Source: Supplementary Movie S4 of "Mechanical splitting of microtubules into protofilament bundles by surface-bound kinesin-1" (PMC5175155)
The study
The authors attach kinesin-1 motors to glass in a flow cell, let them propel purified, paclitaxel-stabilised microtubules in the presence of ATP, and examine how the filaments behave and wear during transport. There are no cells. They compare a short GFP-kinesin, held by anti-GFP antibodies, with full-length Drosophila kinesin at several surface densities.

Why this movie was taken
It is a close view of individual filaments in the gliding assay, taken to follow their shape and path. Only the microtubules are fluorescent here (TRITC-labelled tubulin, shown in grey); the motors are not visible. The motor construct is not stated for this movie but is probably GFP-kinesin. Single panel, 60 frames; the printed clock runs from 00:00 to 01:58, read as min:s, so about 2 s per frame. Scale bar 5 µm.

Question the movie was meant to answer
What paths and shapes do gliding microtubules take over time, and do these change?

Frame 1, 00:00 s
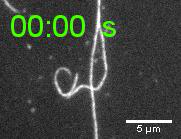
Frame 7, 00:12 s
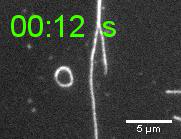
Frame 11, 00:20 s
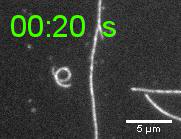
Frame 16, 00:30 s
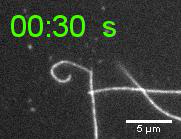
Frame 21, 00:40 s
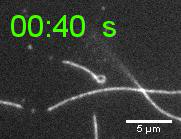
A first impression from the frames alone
The dim front appears to switch turning sense between coils: clockwise, straight, counterclockwise, then clockwise again once free. Seen: the first coil turns clockwise as viewed. The tail passes the right side, then the bottom (frames 1-4), and the tip later leaves over the top toward the right (frames 12-16). The front then runs almost straight (frames 16-17). Read from the geometry at frame 22, the second coil seems to turn counterclockwise: the body ends low, the loop rises on the far side, and a stub crosses back over the body. After detachment the dim piece curls clockwise again (frames 26-28). The notes treat the curling as built-in curvature. Inference: one fixed in-plane bend cannot turn both ways unless the bundle rolls or twists to present its other face, perhaps during the straight interval. Otherwise the second coil was imposed by an obstacle. The second coil's direction is the weak point because the ring is close to the resolution limit.

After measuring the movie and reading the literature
Curved microtubule fragments can switch their turning direction
The thin, frayed front of one microtubule pushed along by kinesin motors curled clockwise, straightened while still attached, then curled counterclockwise, and one thin free fragment in another movie made a similar switch, so such a bend does not always point to the same side.

What is missing comes first: roll, height and invisible motors could not be measured, so the cause is untested, and switching is not general. One of one coiling filament followed in Movie S1 kept its sense for 21 frames, and only 4 of 706 S1 segments bent strongly both ways at one moment.

What is seen is a front that changes sides. In Movie S4 the leading 2.7 µm is dimmer than the body, about 60% of its signal. It turns clockwise at about +1.1 per µm in frames 1-4, weakens to +0.5 by frame 15, and is nearly straight in frames 16-18. It then enters a ring counterclockwise, by 127 and then 282 degrees (frames 19-20). The entry is visible directly, and an automatic trace agrees. A dim piece of matching length then leaves in the opposite direction and curls clockwise. That it is the same bundle is likely, but it is unresolved in frames 22-24 and reappears farther along than its speed predicts.

In Movie S2 one free fragment with about 70% of a microtubule's signal turns counterclockwise (-0.6 per µm), straightens, and turns clockwise (+0.3 to +1.0). It switches before it splits, at steady intensity. So 2 thin filaments were measured switching.

A bend fixed to one side cannot explain these two. Roll of the bundle, or a flattened bundle snapping from left to right, both fit the straight interval. Rolling is established for whole supertwisted microtubules (PMC4569553), but a steady 6 µm pitch does not fit the long clockwise stretch. Both switches lie close to a crossing with another filament, so contact may trigger them. An unseen inactive motor remains possible for the second S4 coil.

The authors say the front leads the microtubule in a curve until the sheet breaks off, after which it straightens. Here the path straightens while the front is still attached, and detachment comes later. Their Fig. S5 prints a third reversal, a counterclockwise ring, an S and a clockwise coil, under a caption saying the filament travels straight again. Turning sense is not mentioned anywhere in the text. The HS-AFM study (PMC5522458) treats collisions and splitting fronts, without reversals in the passages read.

Verdict: a real reversal, measured in two thin filaments and printed once without comment. The observation holds; the roll reading is plausible and unproven. Many isolated bundles, imaged with a face marker and away from crossings, would decide.

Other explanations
(A) Obstacle or inactive motor imposes the second coil (about 0.2). For: splitting occurs at a fixed point; the HS-AFM paper blames collisions for sudden turns (PMC5522458); the ring stays in place in frames 19-22. Against: no bright speck is visible there beforehand, the entry shows no kink, and the next microtubule is about 1 µm away. Not excluded; the averaged-image obstacle test was contaminated by a passing filament.
(B) Composition changes and another sub-bundle leads (about 0.15). For: frames 22-23 show the front dividing; the two ring radii differ (about 0.9 and 0.45 µm); a fragment had come off in Fig. S5; the S2 fragment later splits. Against: in S4 length and intensity are stable in frames 16-20, before division; in S2 the sign changes in frames 13-17, before the split at about 22-23, with steady signal 270-311 then 267-278.
(C) A switch of the tubulin lattice between curved and straight states, the Ziebert proposal cited by the paper (about 0.05). It could straighten and re-bend a filament; not tested, and I did not open that paper.
(D) Random meander of a flexible tip (about 0.05). Against: curvature of 1-2 /µm over full turns, and both-sign bending at this level is rare in S1 snapshots (4 of 706).
(E) Tracing error or clockwise entry of ring two: rejected by frames 18-20 and by the automatic trace.
(F) The detached piece is another bundle, which affects only the last switch (about 0.2). For: the jump between frames 24 and 25. Against: matching length and signal, and travel opposite to the parent, as expected after a U-turn.

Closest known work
Nearest opened: PMC5175155 (source; whole text). Same: thin fronts steer microtubules, free bundles curl, and Fig. S5 prints a reversal. Left as new: signed curvature, the statement that the same front reverses, and straightening before detachment.
PMC5522458 (opened, passages): HS-AFM of gliding fronts splitting into single protofilaments; collisions turn microtubules; single protofilaments stay straight because the binding face is held down, while bundles circle. No reversal in the passages read.
PMC4569553 (opened, passages): kinesin-1 follows protofilaments, so supertwisted gliding microtubules roll (8.4 µm for GMP-CPP, about 6 µm for 14-protofilament GDP-taxol). Same: rolling could turn a bend over. Differs: whole microtubules, no curled fronts.
PMC10505170 (opened, passages): taxol segments of different speed give sinusoidal gliding paths. Same: bends of both signs. Differs: whole segmented microtubules, speed mismatch.
Not opened, abstracts only: PMC12956854 (chiral gliding of cyanobacteria, an analogy), PMC11637093 and PMC7023455 (theory of confined helical filaments).

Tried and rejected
Clockwise entry of ring two: rejected. The crossing stub at frame 22 as key evidence: not needed. Obstacle test at the ring from averaged frames: weak, contaminated by a passing filament. Steady roll at about 6 µm pitch: disfavoured. S2 traces in frames 4-7: discarded because they pick up a neighbour. S1 snapshot base rate: unoriented skeletons cut at crossings, four frames that are not fully independent, bundles not separated; at the 1.5 µm window both-sign counts are 23 of 706 at 0.3 /µm, 4 at 0.5 and 1 at 0.8, so the low rate depends on the threshold. The snapshot method recovers the S4 switch only at frame 19. Ten literature searches at most; no direct match in those run. Older papers outside this collection may describe it.

